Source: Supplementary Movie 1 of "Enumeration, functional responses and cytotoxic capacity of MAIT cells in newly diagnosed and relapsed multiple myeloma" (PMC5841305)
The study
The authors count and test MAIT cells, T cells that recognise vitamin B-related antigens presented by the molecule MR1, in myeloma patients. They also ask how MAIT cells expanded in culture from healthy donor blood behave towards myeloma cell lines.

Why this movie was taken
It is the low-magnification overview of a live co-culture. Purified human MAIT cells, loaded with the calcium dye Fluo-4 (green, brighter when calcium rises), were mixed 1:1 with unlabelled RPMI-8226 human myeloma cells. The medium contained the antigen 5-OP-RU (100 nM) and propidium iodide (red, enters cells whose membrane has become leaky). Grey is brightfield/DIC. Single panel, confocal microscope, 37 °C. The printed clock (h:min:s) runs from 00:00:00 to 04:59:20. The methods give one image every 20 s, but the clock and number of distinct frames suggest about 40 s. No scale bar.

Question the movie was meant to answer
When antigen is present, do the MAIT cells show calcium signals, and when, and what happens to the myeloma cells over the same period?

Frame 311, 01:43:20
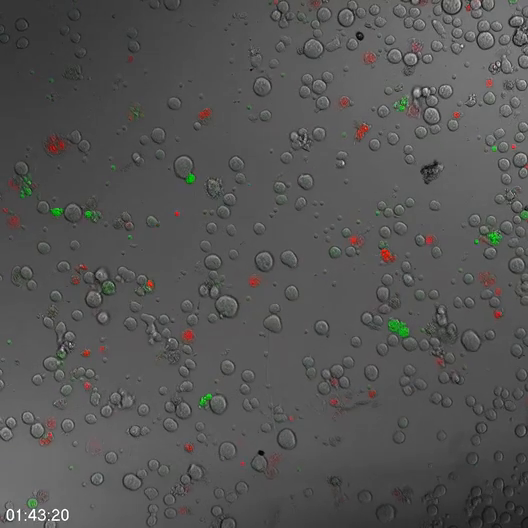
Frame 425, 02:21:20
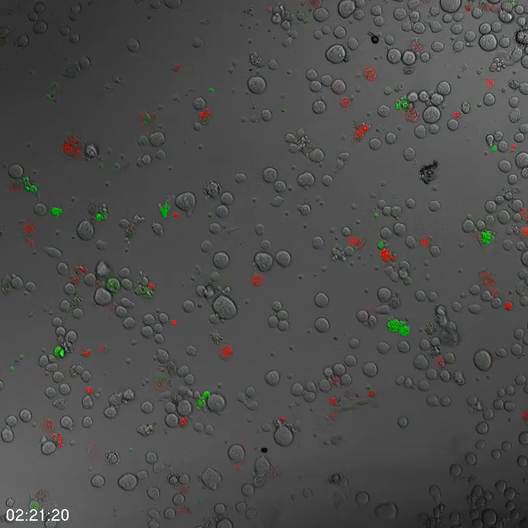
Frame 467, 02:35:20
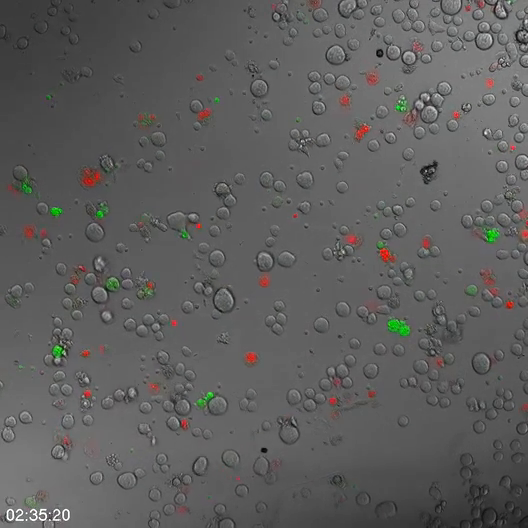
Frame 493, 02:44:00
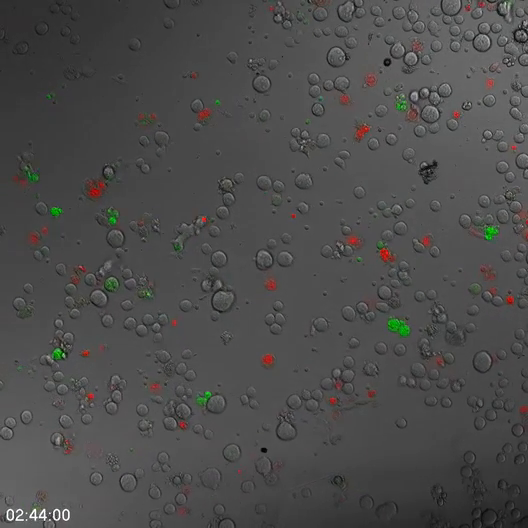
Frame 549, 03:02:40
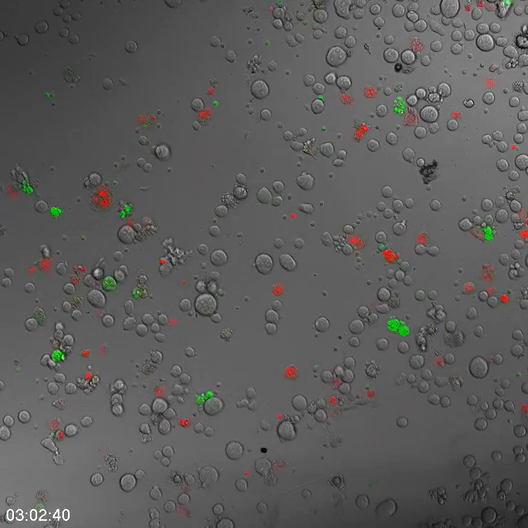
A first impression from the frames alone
Over an hour of calcium-high contact, then stretching and break-up of the large cell. Frames: the bright small cell stays attached while the pair turns and moves. The large cell is drawn to a point, arches into a stalk and arm, becomes a lobed column and collapses into blebs at 2:44 to 2:48. The partner becomes ragged and dims before break-up. Established: cytotoxic T cells often detach soon after delivering a hit, and prolonged synapses are linked to failed or slow killing. Inference: this could be a slow, mechanically active kill in which the killer is also damaged. Pulling between attached cells or unrelated death would look similar.

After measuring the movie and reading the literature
Myeloma cell stretches and breaks beside bright cell
In one pair, a large myeloma cell stayed coupled for about two hours to a small calcium-dye-bright cell, probably a MAIT cell, took on a two-armed shape and broke into blebs, but whether the small cell killed or pulled it is untested.

What is missing comes first. There is no antigen-free or MR1-blocked movie, no caspase, granule or force reporter and no z-stack, and I did not count every pair in the field. So cause and mechanism are untested, and what follows concerns one pair plus selected comparison cells.

The observation itself holds. A green patch appears within the outline of a large cell at about 0:33, reaches its rim by frame 265 and becomes a bright, MAIT-sized neighbour. The association lasts about 130 minutes, though at frames 399-425 only a thin tether joins the two. The large cell then forms a stalk towards the partner and a second arm beside PI-positive debris, and breaks into blebs by 2:44-2:48. Later red-stained material lies close by, but may belong to another cell.

The partner turns ragged and its green falls tenfold in one 40 s step at frames 447-449, while 10 of 10 other bright objects hold level at that moment. About half returns within 8-9 minutes, then fades. Two facts count against reading this as a special collapse: the same partner had shorter reversible dips at 417 and 423, and 1 of the 10 other objects fell by two thirds at 453. Local movement out of the optical section may explain it.

The mechanical reading is weak. Two other cells deform before break-up without a discrete bright partner, one neighbour blebs without stretching, and the distance between the two attachments goes down as well as up, with a tracking gap. The killing reading is also open: of three large cells examined beside long-lived bright cells, only the flagged one broke up.

The simplest account, about even odds, is an ordinary slow kill with a target caught between two attachments. The paper gives flux from about 70 minutes, blebbing at 90.8 minutes on average with longer cases, and a killer persisting through break-up in Fig. 7C and MOESM4. NK work also records contacts ending in death without detachment, and CTLs pull locally on soft beads. What is left as new is this pair's shape and signal history, one event, of low general weight. A census with MR1 blockade, z-stacks and a calcium-independent dye in the MAIT cells would decide.

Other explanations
1. Bright partner is a dying MAIT cell or not an active killer, and the large cell dies otherwise: ~24%. For: 2 of 3 large cells beside long-lived bright cells survive; one such bright ball turns PI-positive by 861; a neighbour blebs with no bright partner. Against: the flagged partner moves, changes shape and regains signal, unlike inert debris.
2. Killer actively pulls the target: ~10%. For: stalk points to the partner. Against: elongation in 2 cells without a bright partner; green-red distance falls as well as rises; the large cell seems to send the lobe. Force untested.
3. Large cell polarises or moves by itself and death is coincidental: ~12%. For: points and indentations in other and earlier outlines. Against: break-up follows the stretching directly.
4. Artefact or mistaken continuity of the pair: ~4%. The sequence is followed in closely spaced frames. For the 447-449 signal drop alone, local movement out of the ~5 µm section is at least as likely as a calcium fall, given two earlier reversible dips; a whole-field fault is not supported.

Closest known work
Nearest: PMC5841305 (source, opened): same cells, long attachment, flux, blebbing, persistence in a serial killer. Left as new: only the shape history and partner signal history of this one pair.
PMC5735063 (opened): NK-lymphoma pairs, mean contact 20 min, deaths at 57 min (single contact) and 92 min (multiple), some contacts ending in death without detachment; no stretching in the passages read.
PMC5216932 (opened): NK granule kills use one 10-20 min conjugation, FasL kills contacts under 4 min; our association is much longer.
PMC5059872 (opened): commentary; blocked CTL detachment lengthens dwell time and slows serial killing.
PMC6946705 (opened): CTLs push and pull on soft beads at micrometre scale; shows local pulling is possible, not whole-cell stretching.
PMC10869718, PMC6881447, PMC9184626 (abstracts only): synaptic mechanics and CTL protection from perforin. The classic failed-killing/prolonged-synapse paper was searched for and not found.

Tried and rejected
- Whole-field gain, bleaching or focus fault for the 447-449 drop: not supported, 10 of 10 other objects held level at 449. The drop as unique or clearly calcium: not supported, because of dips at 417 and 423 and one other object's fall at 453.
- First comparison box: not on a bright cell, discarded. First script failed on memory.
- DIC outline segmentation: merged neighbours, discarded.
- Complete partner membrane rupture at 449: disfavoured by signal return.
- Stretching specific to a bright partner: rejected by 2 cells. Bright partner sufficient for death: rejected by 2 large cells.
- Steady separation of the two attachment points: rejected, distances not monotonic and tracker lost at 467-491.
- Cell-in-cell escape: not testable in one plane.
- Not run: field-wide census of deaths, stretching and signal drops; partner signal in MOESM4.

